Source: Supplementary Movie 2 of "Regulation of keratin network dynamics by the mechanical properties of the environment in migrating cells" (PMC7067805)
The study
The authors film fluorescent keratin in single migrating primary human epidermal keratinocytes (from neonatal foreskin) and measure how the keratin network moves inside the cell, on surfaces with different patterns, coatings and stiffness.

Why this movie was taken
It is an example from the experiments in which the cell's path is imposed by the substrate. The cell sits on a micropatterned glass coverslip carrying a sinusoidal (wavy) fibronectin-coated stripe, 15 µm wide, curvature 0.02 µm⁻¹; the stripe itself is not labelled. The cell was transiently transfected with K5-YFP (keratin 5 fused to yellow fluorescent protein), which reports the keratin filament network. Top panel: K5-YFP fluorescence, shown in green. Bottom panel: matching bright field image. Laser confocal microscopy, 63x objective, 1 image per min for about 120 min (clock printed, 0 to 119 min). Scale bar 5 µm.

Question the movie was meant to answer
How do the cell's shape, its edges and its keratin network behave over time on a curved stripe, and do the convex and concave sides of the cell differ or look alike?

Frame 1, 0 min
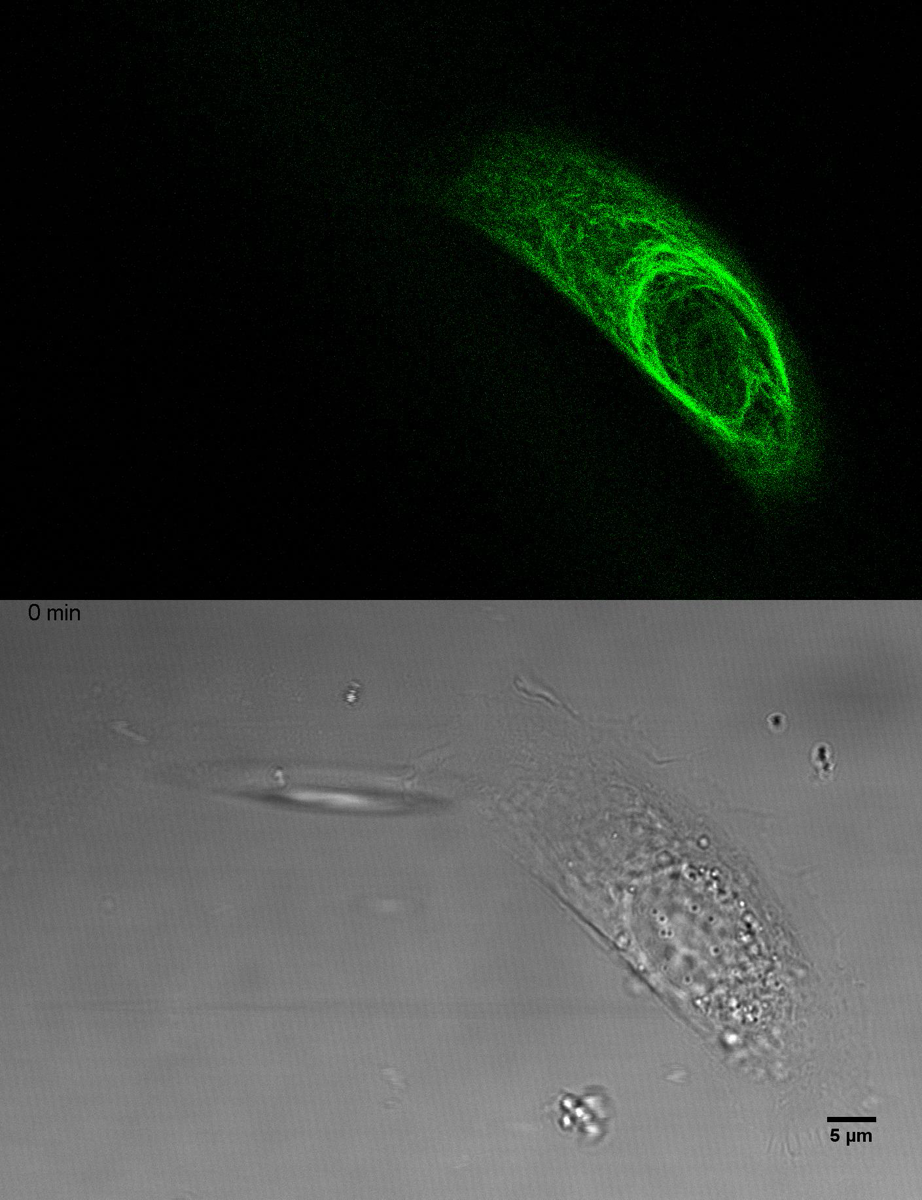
A single epidermal keratinocyte is confined to a curved, 15 µm fibronectin stripe, where integrins can anchor it and passivated glass beyond the stripe presumably cannot. In migrating keratinocytes generally, actin polymerization pushes out the lamellipodium and actomyosin pulls in the rear. Keratin filaments form more slowly remodelled, tension-bearing bundles that grow peripherally, drift inward and gather around the nucleus. K5-YFP reports that network, so the movie can test whether a path bent by the substrate makes its two flanks behave differently.

The cell is already elongated and bent along the stripe. Keratin is concentrated in a thick cage around the oval nucleus, with bundles along both its flanks and finer strands crossing it. A looser mesh fills the cytoplasm on one side of the nucleus and fades toward that end, where new network may be assembling. The flanks already differ: the concave edge is smooth and sharp, with keratin running close beside it, suggesting a taut, contractile border, whereas the convex edge is bowed, with a keratin-poor margin and thin processes outside it.

The nucleus sits toward one end, near fine fibres that could be retraction fibres. That end is probably the rear, but one frame cannot establish direction.

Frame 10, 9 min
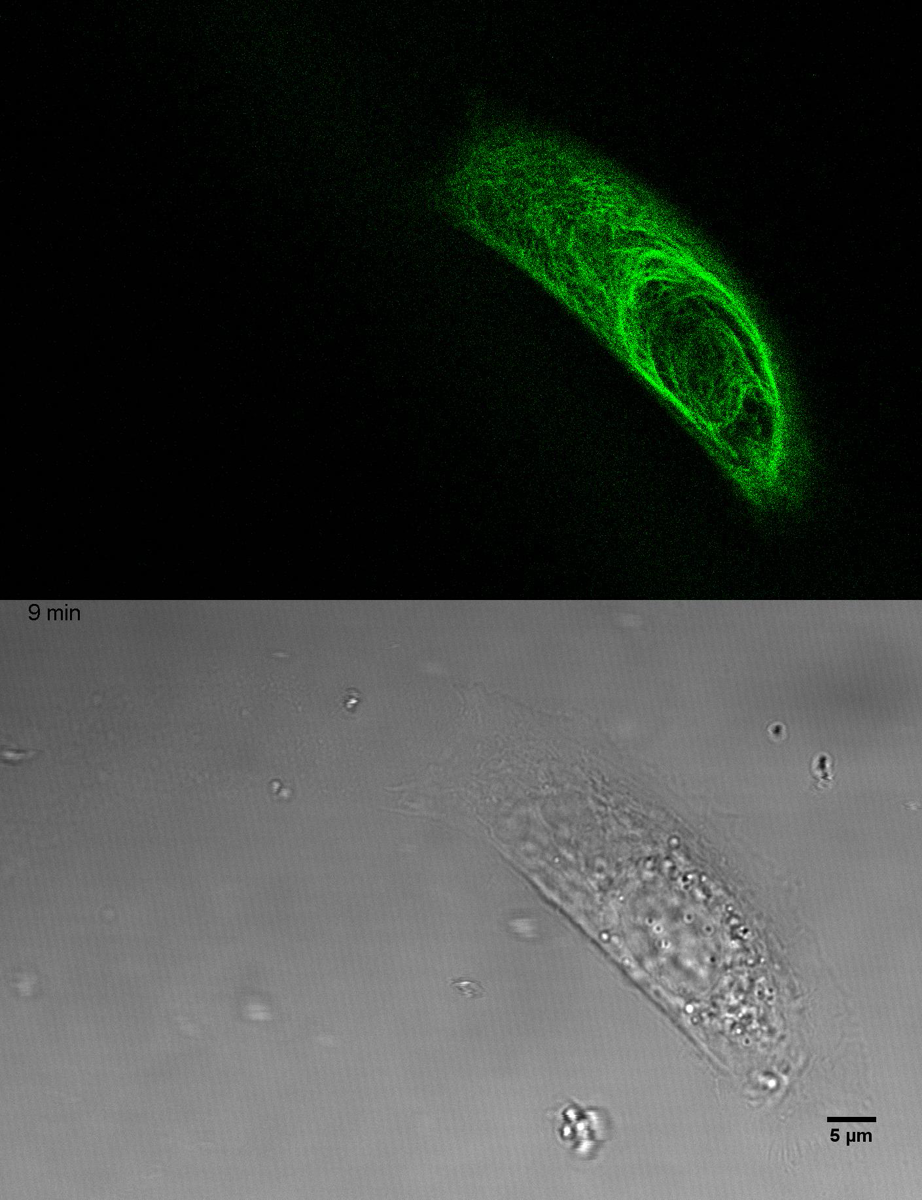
The keratinocyte is beginning to pull itself along the stripe, which supports the earlier guess that the nucleus-containing end is the rear. The nucleus and its keratin cage have shifted only about 0.5–1 µm toward the other end, where a thin, keratin-poor veil reaches ahead of the network and draws out into fine processes at both corners, probably an actin-driven lamellipodium.

Behind the veil, the K5-YFP mesh has become denser and more distinctly filamentous, and its dense limit has moved about 2 µm forward, more than the nucleus has. That fits filaments assembling or bundling there, although a small focus change could contribute.

The tail has not followed. It has narrowed to a point, and the bundles flanking the nucleus now run farther into it and converge, as if rear adhesions still hold while the body moves forward. Keratin here is probably being drawn into line by that tension.

The flanks remain different: the concave edge stays smooth and closely lined with keratin, while the convex bundle bows around the nucleus inside a pale margin with fine fibres beyond it, probably left attached as the body shifts.

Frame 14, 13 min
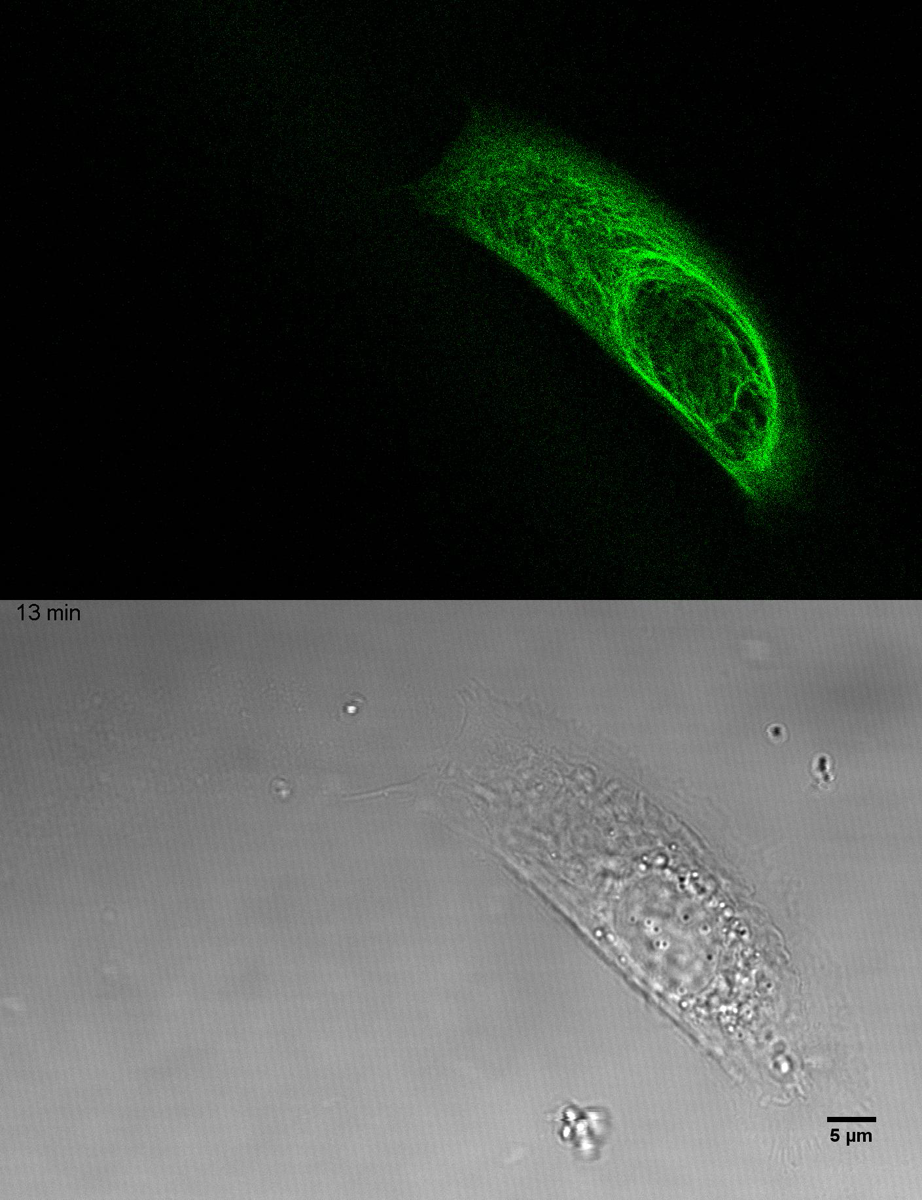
The keratinocyte is now advancing unevenly at its front, mainly at the corner where the leading end meets the concave flank. That corner has drawn out into a pointed tip with a thin straight process, probably actin-based, probing several micrometres farther along the stripe. Faint K5-YFP fills the base of the corner and continues, barely above background, along the inner part of the process but not to its tip. It is too weak to call a filament, so the filament network trails the protrusion.

The leading edge between this corner and the convex one now curves inward and looks like membrane under tension between two adhesive points.

At the rear, keratin has withdrawn about 1–2 µm from the tail on the convex side, while a thin strand along the concave flank still reaches the tip. Fibres behind the cell persist, so the rear is probably only partly released. The nucleus has barely moved, about half a micrometre, and the mesh over it keeps its texture, so the cage itself is not visibly being remodelled.

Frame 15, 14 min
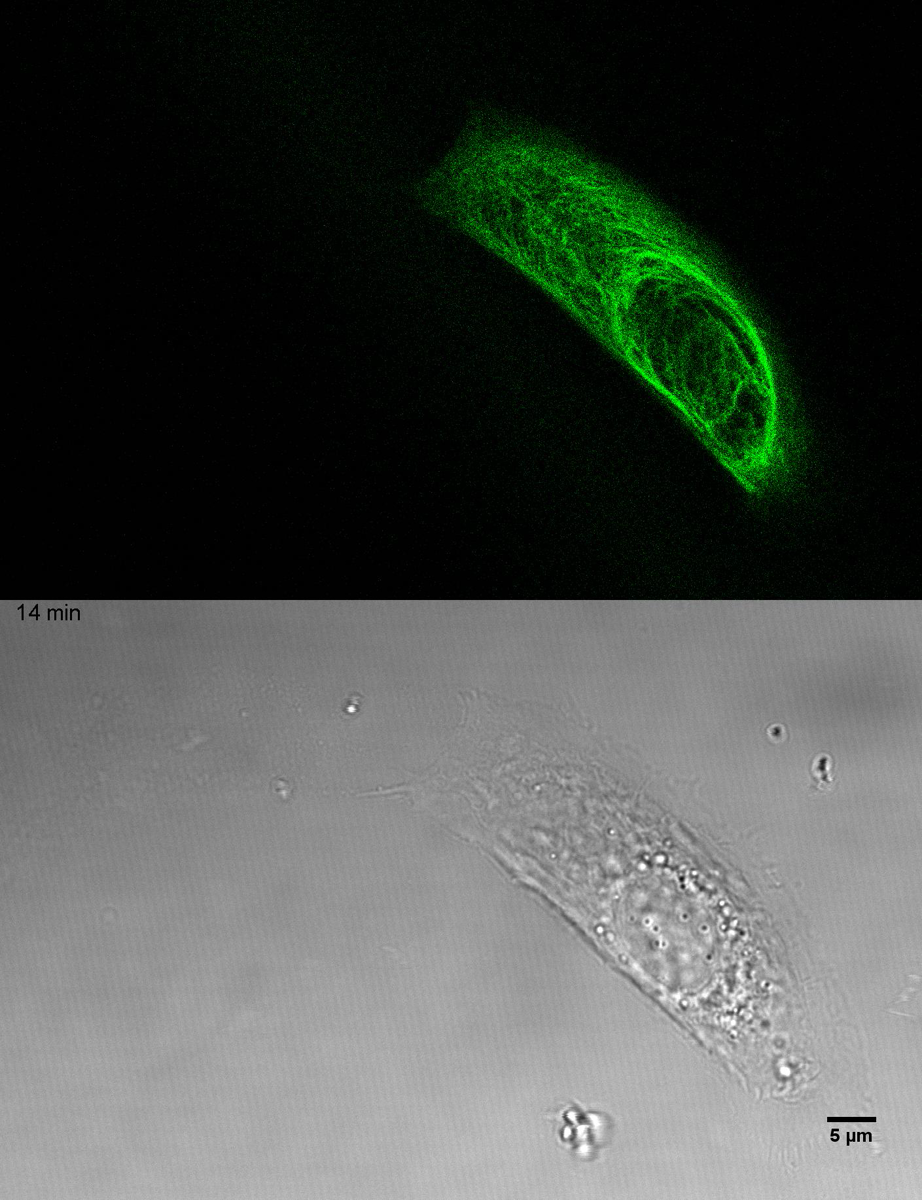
The keratinocyte spends this minute reworking its edges while the body stays put: the nucleus shows no clear displacement and the tail tip moves by half a micrometre at most. At the front, the pointed process on the concave side has shortened by roughly 1 µm and changed angle slightly, while its base has broadened into a wedge. It is probably a dynamic actin-based probe, with membrane spreading along it as its tip retracts. K5-YFP has not visibly advanced with that wedge, which fits keratin lagging behind protrusion.

On the convex flank, the wavy fold beside the nucleus has flattened, and fine spikes stand out along the margin. A ruffle collapsing is plausible, although a small focus change could also hide it. The concave edge remains a smooth, continuous line, so edge activity is still uneven between the flanks.

The mesh over the nucleus keeps the same texture and the bundles flanking the nucleus hold their positions, so keratin around the nucleus is stable on a timescale at which the membrane edges are not.

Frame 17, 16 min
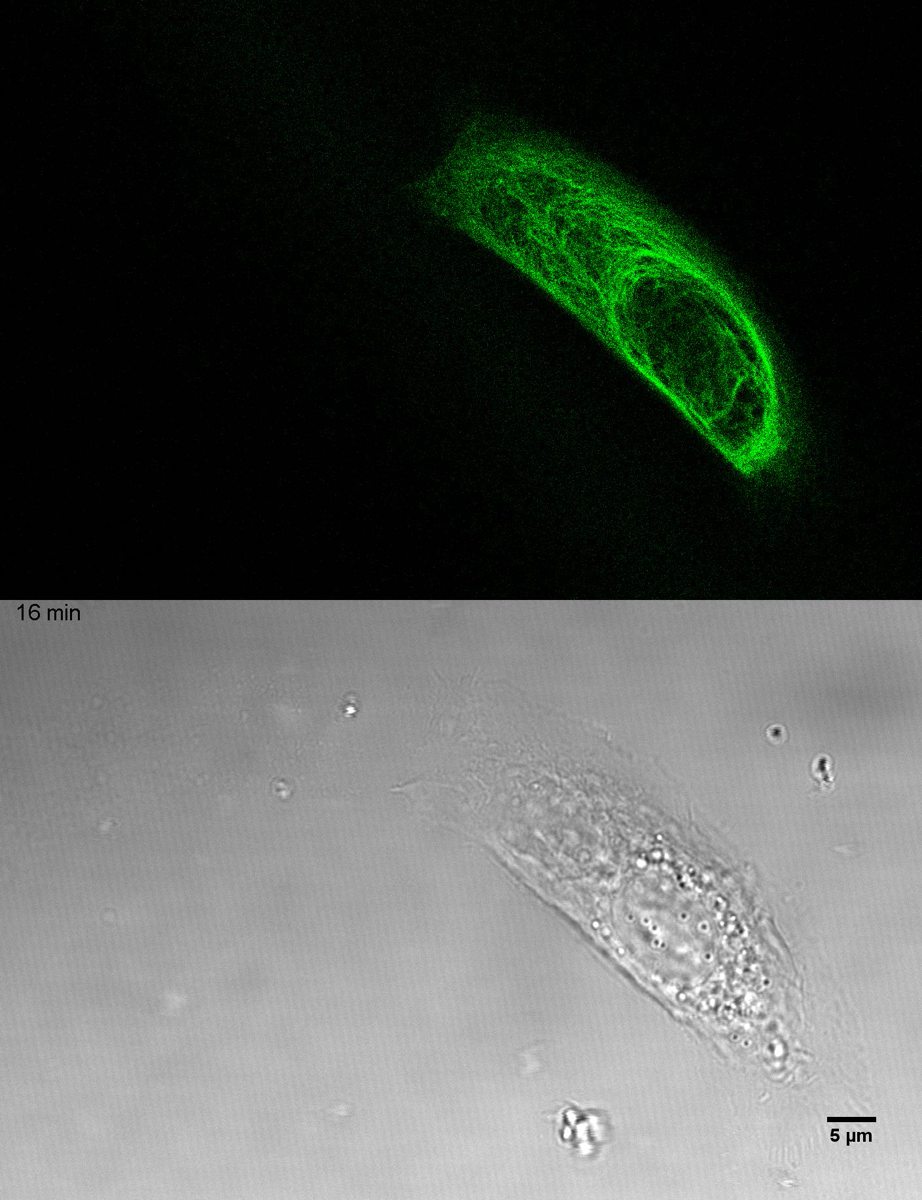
The keratinocyte is now retracting its rear: the tail's keratin tip moves about 1.5 µm forward in two minutes, and a vesicle near the tail moves with it, while the nucleus barely shifts. The tail is therefore closing up on the nucleus. Its sharp keratin point on the concave side has become a blunt, denser K5-YFP patch where the flanking bundles meet, probably existing filaments compacted as actomyosin pulls and rear adhesions give way. Fine fibres remain outside the tail, consistent with retraction fibres.

At the front, the process at the concave corner has shortened by 3–4 µm, supporting its reading as a transient probe. A very thin veil now reaches farther forward at the convex corner, so protrusion may be switching sides. The keratin front has hardly advanced.

Behind it, the mesh shows clearer strands with dark gaps, suggesting bundling, though a focus shift could also do this. The strand crossing behind the nucleus persists, so the cage is holding together as the rear shortens.

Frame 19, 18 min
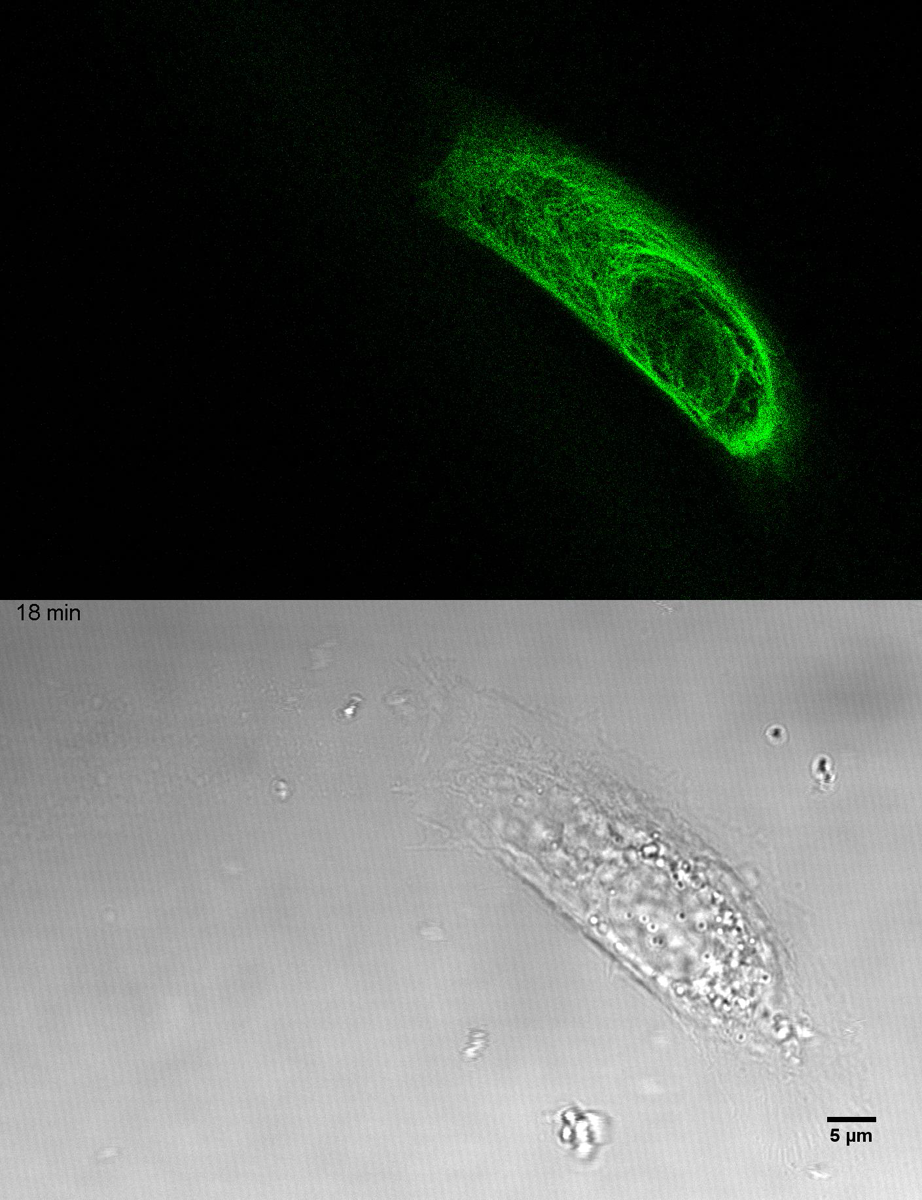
The keratinocyte's two ends are now more clearly coupled: the convex front corner advances as the tail keeps shortening. That corner has pushed about 3 µm farther along the stripe and bears fine spikes, probably filopodia within an actin-driven lamellipodium. A very faint K5-YFP haze follows it, too diffuse to be called filaments. At the concave corner the single probe has given way to several short processes, and keratin there has drawn back by about 1 µm, supporting the suspected switch in protrusion toward the convex side.

The keratin tail has moved another 1–1.5 µm forward and has become a rounded, dense cap; tail vesicles move with it. The nuclear cage hardly moves, so the rear is still being compressed against it, probably by actomyosin. Fibres remain behind, as retraction fibres would.

The dark gaps in the front mesh are as distinct as before, so a lasting opening in the network explains them better than a focus change; bundling around them, or an organelle inside, remains possible. The concave edge remains smooth and keratin-lined.

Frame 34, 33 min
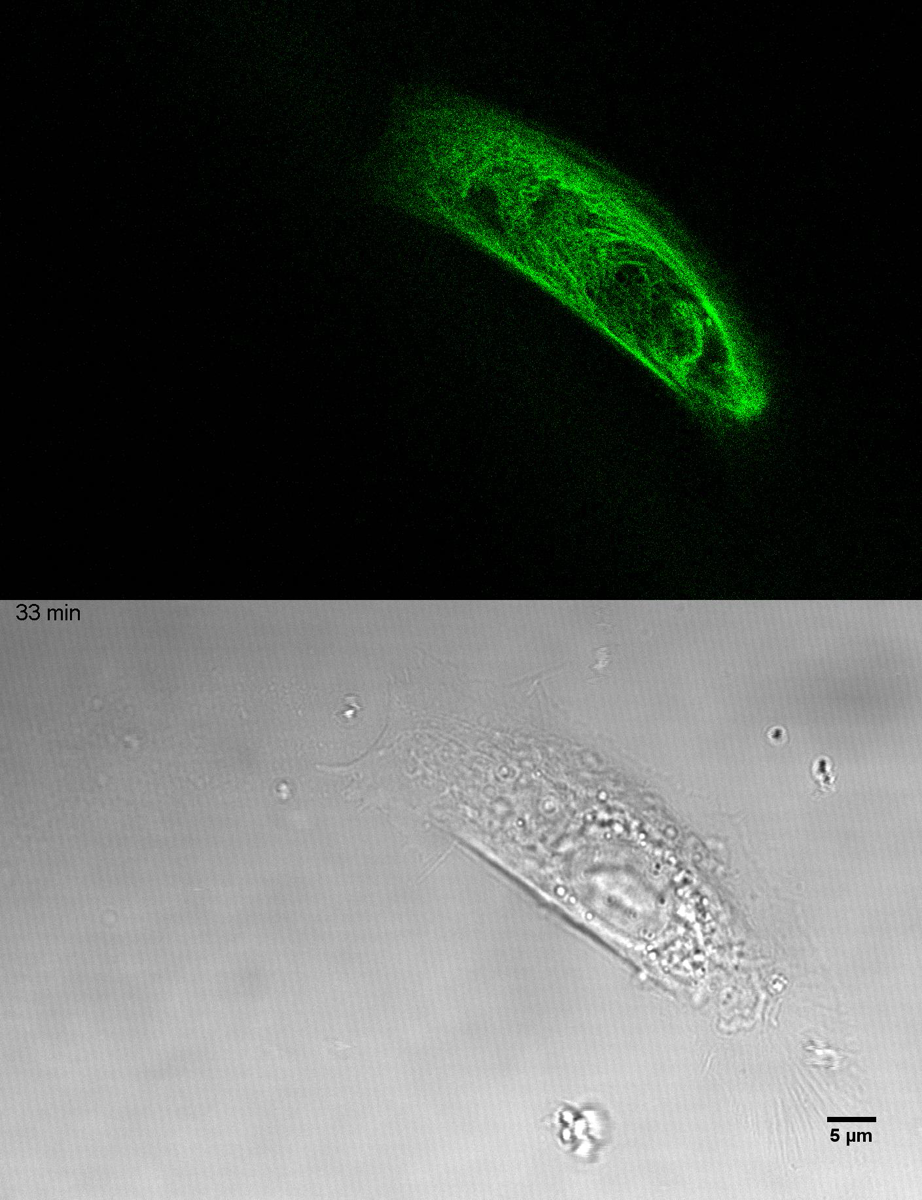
The keratinocyte goes from shortening its tail to moving its whole body along the stripe. The nucleus and its keratin cage advance about 4 µm in 15 min, but the keratin tail covers 5–6 µm, so for the first 10 min the rear keeps closing on the nucleus. Only then does the tail nearly pause for a few minutes and taper toward the convex flank, while the nucleus goes on and a dark pocket shows between them. Rear adhesions probably let go in bouts. A K5-YFP strand curving behind the nucleus thickens and moves with it, probably cage filaments gathering there under load. Retraction fibres persist behind.

At the front, ruffles fold up, then an inward-curving edge spans the two corners. The concave corner gains roughly 8 µm while the convex one gains far less, so the switch to convex-side protrusion was temporary. Diffuse keratin follows, still behind the membrane.

One gap in the front mesh persists throughout and darkens, so it is real structure; an organelle may occupy it. A pair of small holes also becomes distinct in the cage over the nucleus. The concave edge straightens into a bold, keratin-lined line, consistent with tension.

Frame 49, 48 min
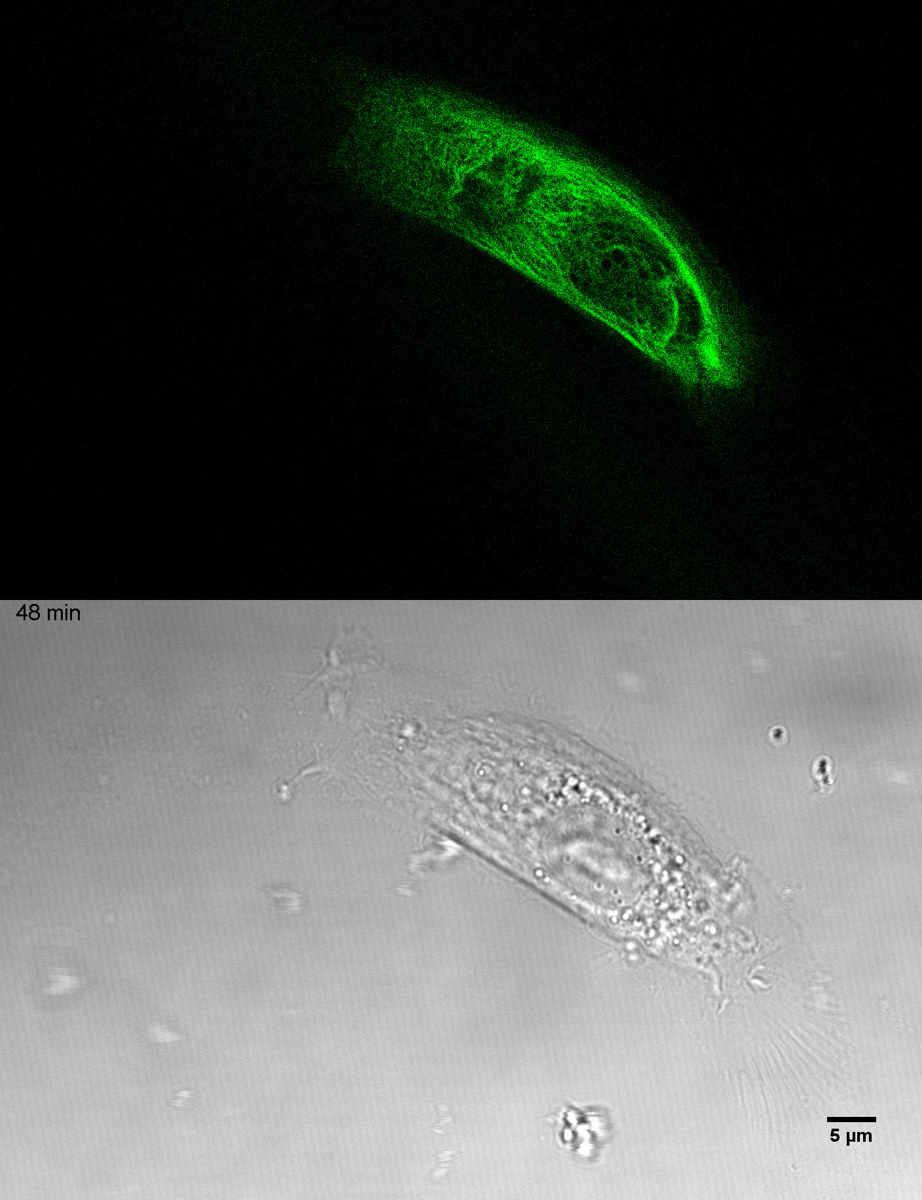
The keratinocyte now advances as a unit: the nucleus, the front limit of K5-YFP and the keratin tail each move about 4 µm in 15 min, so the nucleus is no longer pulling away from the rear. The convex corner of the leading edge has caught up, so the concave lead was temporary too. Ruffles rise at the front as both corners extend processes, with keratin still trailing them.

On the convex flank, the bundle has become a bolder continuous arc. Its dense tail knot persists most of the interval, then stretches forward along the arc, probably existing filaments drawn into line by traction. The strand behind the nucleus thins from a crescent to a cleaner arc as it advances, weakening my suggestion that filaments keep piling up there. The front mesh gaps move less than the nucleus, so parts of the network may lag internally.

A fan of retraction fibres marks the vacated stripe. The concave edge stays smooth near the front but is less bold beside the rear, perhaps from easing tension.

